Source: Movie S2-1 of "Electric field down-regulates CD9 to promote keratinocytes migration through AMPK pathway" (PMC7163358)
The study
The authors apply a direct electric field (200 mV/mm), similar in strength to that at skin wounds, to cultured keratinocytes, film how single cells move, and test what the membrane protein CD9 and AMPK signalling do in this.

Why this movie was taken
It is a control. HaCaT cells (a human keratinocyte line) were infected with an empty adenovirus vector (Ad-GFP, without CD9), plated and filmed with no electric field. Companion movies show the same cells in the field, and CD9-overexpressing cells with and without it. The image is one grey-scale transmitted-light panel; no fluorescence is shown. Frames are 5 min apart, for about 3 h (35 frames). No clock, scale bar or labels are visible in the two frames seen. The movie was identified from its caption and file order; nothing visible in those frames confirms the treatment.

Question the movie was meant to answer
How do vector-control keratinocytes move and what shapes do they take without an applied field, including how far, how fast and in which directions?

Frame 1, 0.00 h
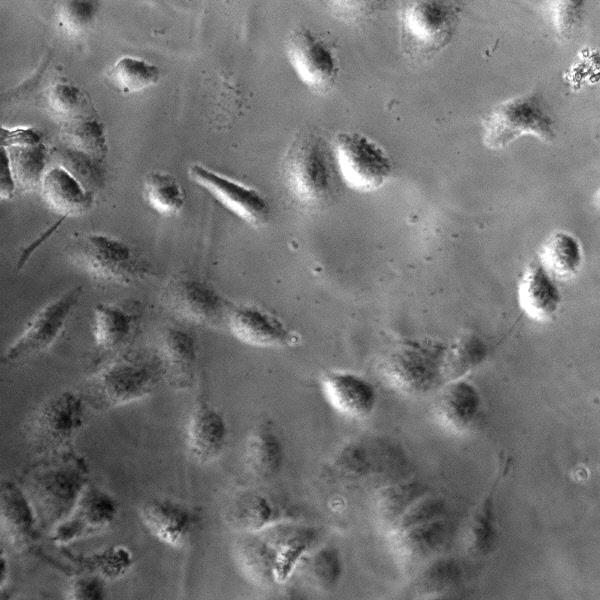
These are HaCaT keratinocytes, the epidermal cells that resurface wounds, plated sparsely enough for many to move alone. A keratinocyte crawls by pushing out an actin-driven lamellipodium, gripping the matrix through integrins, and pulling its rear forward with myosin. In other work, an electric field like that at a wound biases which side protrudes, and CD9, a tetraspanin that associates with integrins, influences adhesion and motility. These cells should carry only the empty vector and feel no field, so the movie tests what they do without that cue: whether they polarise on their own, and whether their headings share any direction.

The population starts out mixed in shape and spreading. Several cells are compact and domed, bending light strongly at their margins, which suggests weak spreading or partial retraction; others are flat, with granular centres that fade into thin edges. A few look polarised: one rod-shaped cell, a broad cell with a concave side, and cells drawn into thin tails, probably retraction fibres or stretched contacts. Loose clusters toward the lower part of the field show that some cells remain in contact, while others stand isolated. The long axes share no obvious orientation, but a single frame cannot reveal direction or speed, and shape alone does not show which end leads.

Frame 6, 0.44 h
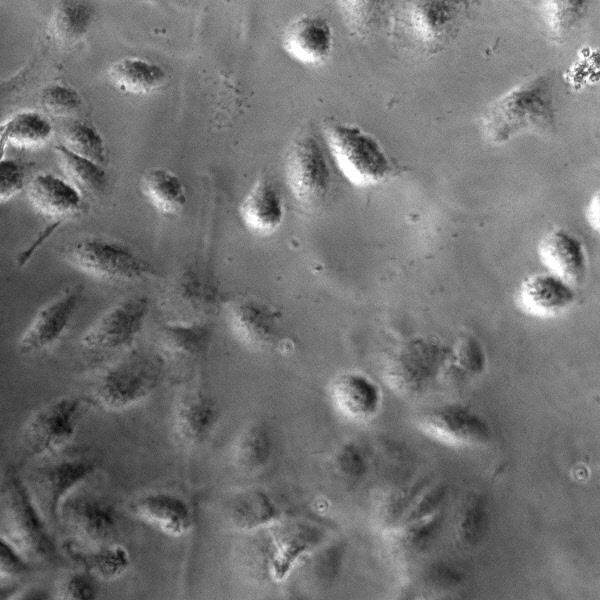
The keratinocytes are remodelling adhesions and shape without any imposed cue, and much of the early change is retraction. The rod-shaped cell reveals its polarity: its long, narrow end is a trailing tail that draws in steadily over about 20 min, while the opposite end advances only a little. Its body shifts toward the flat pair nearby, then becomes a compact teardrop with its point turned to a new side, so the original axis did not persist. Probably myosin contraction pulled the rear free as its integrin adhesions released.

One cell of the right-hand pair loses its thin tether to the cluster between about 5 and 10 min and then rounds, as expected if tension outlasted the attachment. Another cell elongates away from that cluster, the pointed cell beside it rounds up, and the concave cell flattens and fills in its hollow side.

Most bodies move less than about one cell length, and their small displacements share no clear direction.

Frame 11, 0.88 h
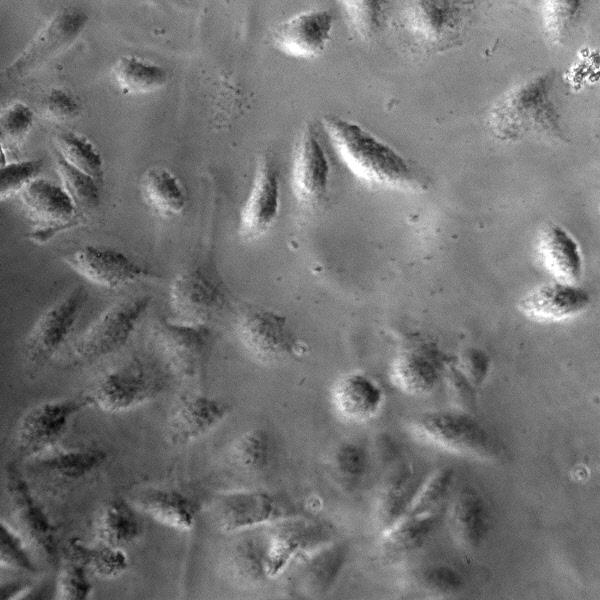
The keratinocytes are shifting from retraction to re-extension, rebuilding a long axis without yet using it to travel. The teardrop cell lengthens into a spindle, its pointed end extending while its blunt end stays nearly in place. The largest cell of that trio keeps one end fixed and pushes the other steadily outward along its axis, probably by actin-driven protrusion onto new adhesions. The flat cell between them narrows and thickens, so there the sides probably contract while the ends hold.

The right-hand pair stays in contact but tapers, one cell stretching crosswise to the other. A round cell near the top spreads to one side, whereas the domed cell lower down remains round, so recovery is not synchronous. Beside the left cluster, a thin tail shortens and folds toward the cell bodies, suggesting rear release.

The new axes point in different directions and most bodies shift less than a cell length, consistent with each cell polarising independently.

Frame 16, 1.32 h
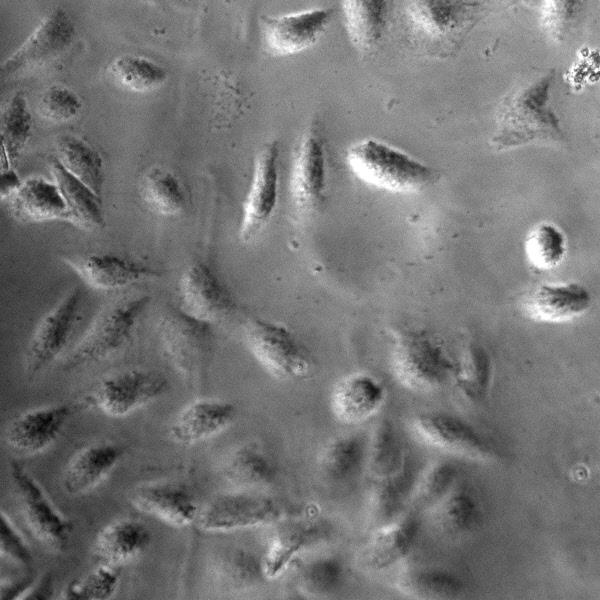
The keratinocytes continue to polarise individually, but now one turns its long axis into a short step. In the largest cell of the trio, the end nearer its neighbours is the rear: it gives way slowly from about 1.0 h, then retracts faster, covering nearly as much ground in the last 5 min as in the 15 min before, while the opposite tip creeps slightly outward. The body shortens and thickens, as expected if myosin tension built up while rear adhesions failed progressively. The other two trio cells lengthen and narrow almost in place, so elongation alone is not migration.

In the right-hand pair, the upper cell shortens and rounds, parting from its partner between about 1.15 and 1.24 h; the partner stays elongated. Contractile detachment is likely, though mitotic rounding is possible and no division is visible. The spreading cell near the top becomes a broad wedge with a concave edge, while the domed cell lower down remains round.

Movements still lack a common heading and are mostly under one cell length.

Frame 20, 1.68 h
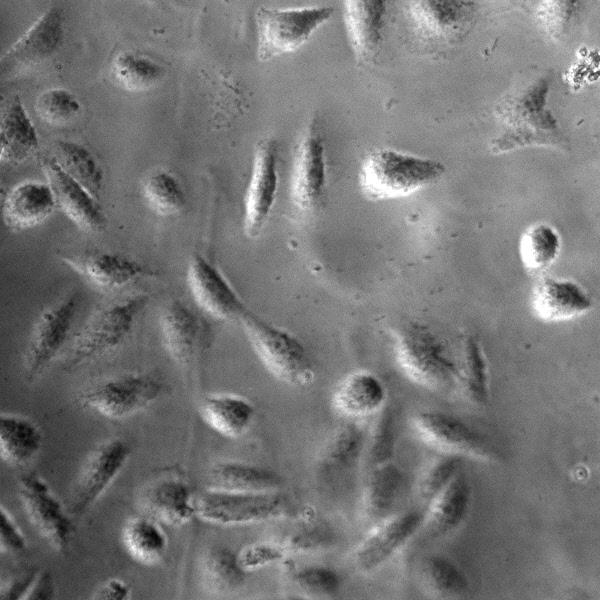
Individual keratinocytes are now converting rear release and loss of neighbours into short steps, in opposing directions. In the lower left, a cell joined to its neighbour by a thin tail crawls away; the link thins, is gone by about 1.59 h, and the tail draws into a compact body, leaving specks that may be adhesion remnants. Two nearby cells round up and shift roughly half a cell length the opposite way, which rules out stage drift and argues against one shared directional cue.

In the largest trio cell, the rear retraction continues early, then slows; the cell becomes a teardrop, its narrow tip facing away from the old rear but hardly advancing, so the step comes mainly from rear release. Its two neighbours barely move. The wedge cell near the top spreads further, holding a concave edge between anchored corners.

The right-hand pair touches again as the elongated partner pulls in its side tail and bulges toward the rounded cell. That cell still has not divided, so mitotic rounding remains unresolved. The domed cell stays round.

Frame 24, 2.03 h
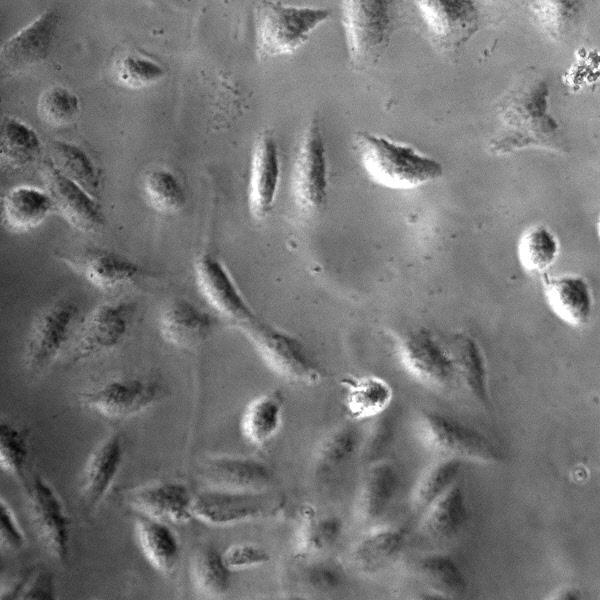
The keratinocytes again change polarity instead of persisting on a heading, and one cell may be dying. The long-domed cell turns abruptly bright and lumpy between 1.85 and 1.94 h, then bears irregular projections; as it contracts, it shrinks visibly. Such violent cortical blebbing suggests apoptosis, although blebbing during division is possible; no daughters are visible. Just before, a flat neighbour below had extended a long process to its margin, so contact came first, but nothing shows that it was the trigger.

One of the two lower-left cells that had rounded and shifted, a different cell from the one that broke its tail, elongates toward the domed cell and rounds by 1.85 h about half a cell length further on. It then forms a small projection and re-extends along a different axis. Rounding thus seems to reset its front and rear.

The largest trio cell keeps its narrow tip nearly fixed while its former rear pushes out a new point, so it does not build on its previous polarity. Its far spindle neighbour shortens from the lower end. In the right-hand pair, the partner pulls in its outer point and backs away, leaving at most a faint bridge; the rounded cell remains undivided. Headings still differ between cells.

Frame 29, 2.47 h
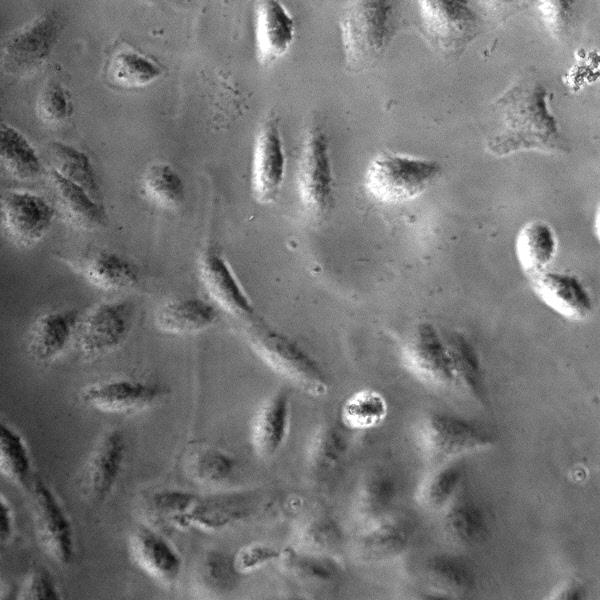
The keratinocytes are mostly remodelling rather than travelling, but one now makes a coherent step. The far spindle beside the largest trio cell draws in its lower end while its upper end advances, carrying the body roughly a third of a cell length. This is front and rear working together, probably with protrusion above matched by myosin-driven release below.

Others lose their front while neighbours spread. The triangular cell at the top edge holds its point until about 2.29 h, then pulls it in within about 5-10 min and becomes narrow and domed, consistent with adhesions giving way under tension. The largest trio cell withdraws its newly made point and broadens that end into a granular, flatter base, while its opposite tip stays put, so that protrusion was also short-lived.

Meanwhile, the cell that had rounded in the lower left flattens into a spindle pointing toward the long pair, and a domed cell in the left cluster loses its bright rim as it spreads. The right-hand partner extends back onto its rounded neighbour. That neighbour, undivided more than an hour after rounding, is now less likely to be mitotic.

The blebbing cell pulls in its projections by 2.21 h and stays round and coarsely granular without dividing; death remains probable but unproven.

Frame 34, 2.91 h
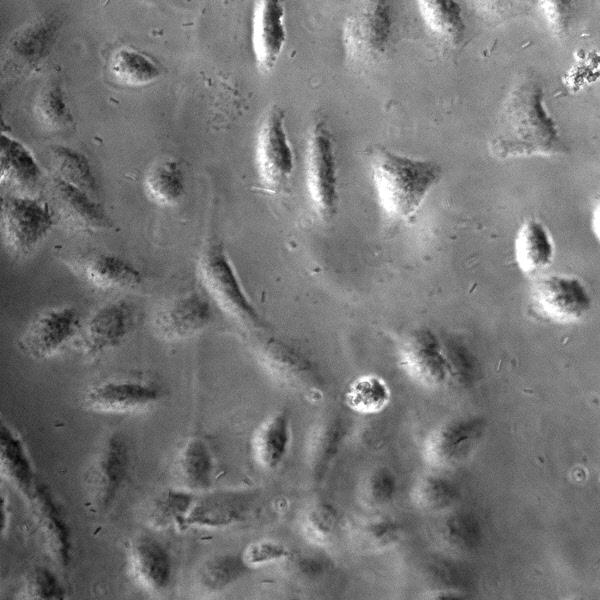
Most keratinocytes keep swapping protrusions, while one still builds on a single front. The far spindle of the trio keeps moving the same way, upper end leading and lower end drawing in, as it has since about 1.9 h, now more slowly and with a thicker body. The largest trio cell holds its old tip and, from about 2.65 h, pushes a third point out of its broad side, becoming triangular; competing actin-driven fronts would stretch it without carrying it far. The near spindle narrows and lengthens, chiefly at its lower end.

In the lower left, a flat cell rounds by 2.56 h and then elongates along a new axis, again suggesting that contraction resets polarity. The right-hand partner shortens and broadens, while its undivided neighbour becomes slightly pointed, favouring reversible rounding over mitosis. The blebbing cell stays round and undivided. Headings remain uncoordinated.

Rod-shaped particles, present singly since early in the movie, become several times more numerous in the background between about 2.74 and 2.91 h and change position between frames. They are probably bacteria, though unproven. So rapid a rise is faster than ordinary bacterial division, so they more likely swam, settled or were carried into view. The cells' retractions began well before it, but late behaviour may not be purely baseline.

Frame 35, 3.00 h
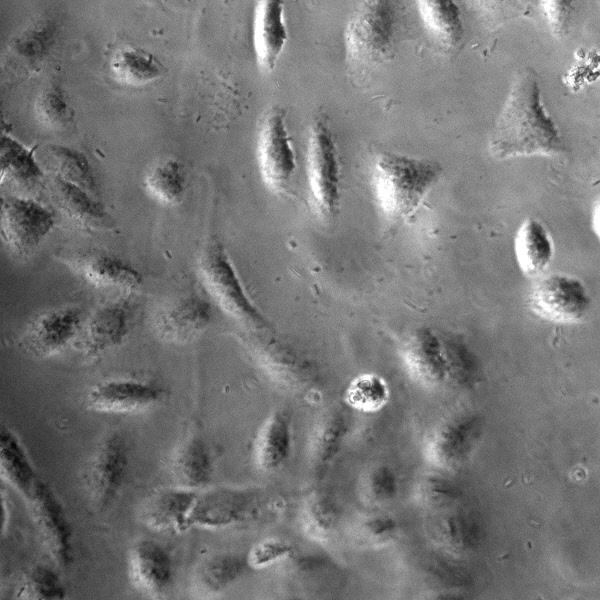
The keratinocytes barely change over these last 5 min: nearly every body, including the triangular trio cell with its three competing points, keeps its place and long axis. Their adhesions evidently hold over minutes, so the larger shape changes seen earlier came from bouts of protrusion and release. The far spindle shows a faint, thin process at its withdrawing lower end, reaching toward its near neighbour; it may be a retraction fibre, or a rod lying at the cell edge, and one frame cannot decide. The blebbing cell stays round, coarsely granular and undivided, so death remains likely.

The rods, by contrast, have changed position and orientation throughout the field while the cells stayed put. That rules out stage drift and fits motile bacteria, although fluid currents could also carry them.

Over 3 h, these cells repeatedly polarised, contracted and re-extended, but 36 tracked cells ended a median of about half a cell length from their start, only two clearly beyond a full length. Their net headings are statistically indistinguishable from random. Without a field they appear motile but slow, with fronts usually changing before they carry the cell far; the possible contamination is a caution for the final minutes.

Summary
Keratinocytes move by coupling actin-driven protrusion and integrin adhesion at the front to myosin-driven release at the rear; the frames show only the resulting shape changes. Early on (0-0.44 h), retraction dominated: the rod-shaped cell drew in its tail and a tether in the right-hand pair was lost. By 0.88 h several cells had re-extended into spindles on different axes. Short steps followed: the largest trio cell's rear gave way slowly from about 1.0 h and fast at about 1.3 h, and a lower-left cell broke its link by about 1.59 h while two nearby cells shifted the opposite way. From 1.85 h, many new fronts were abandoned. The largest trio cell pushed out a point, withdrew it by 2.47 h, then made another and became triangular by 2.91 h. Its far spindle neighbour was an exception, moving one way with a steady front and rear from about 1.9 h. One long-rounded cell blebbed and shrank at 1.85-2.03 h and probably died. The cells thus appear able to polarise on their own, but most do not keep a front long enough to travel far. Rod-shaped particles, seen singly from the start of the movie's first half hour, became abundant after about 2.74 h.

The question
The movie answers this largely for shape and direction. Without an applied field, 36 tracked cells ended a median of about half a cell length from their start after 3 h; only two clearly exceeded one cell length. Their net headings pointed all ways and did not differ from random (mean resultant length 0.14, p about 0.5), and the stage drifted negligibly. This agrees with random migration of HaCaT monolayers without a field in other work (PMC10365154). The cells became spindles, teardrops, triangles, broad wedges or round cells, often switching among them (the trio at 0.00, 0.88, 1.68 and 3.00 h). Absolute distance and speed cannot be given without a scale bar, and crowded cells at the lower edge were not all tracked. Nothing visible confirms the vector or field status, and any field effect needs a matched comparison with the companion movies.

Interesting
First, rounding often preceded a new axis (lower left, two cells, 1.85-2.47 h and 2.56-2.91 h). Contraction may erase front-rear polarity and let a cell choose again. I am moderately confident in the sequence, less in the cause. Mild myosin or ROCK inhibition, with an actin or Rac reporter, would test whether axes then last longer.

Second, the cell that blebbed from 1.85-1.94 h had been round for over an hour, never visibly divided, and lost roughly a sixth of its diameter by 2.12 h. A neighbour's process touched its margin just before. It may have undergone apoptosis, perhaps after poor adhesion or a failed mitosis. Death is likely, its route and trigger unknown. A caspase-3/7 reporter with labelled histone would distinguish these.

Third, rods rose several-fold within about 10 min and changed position while cells stayed put (2.74 versus 2.91-3.00 h). They are probably motile bacteria that entered the focal plane, since division alone would normally be too slow. They could alter keratinocyte behaviour through microbial products. I am fairly confident of the increase, less of identity. Gram stain, culture or 16S sequencing, and a repeat in clean medium, would settle it.

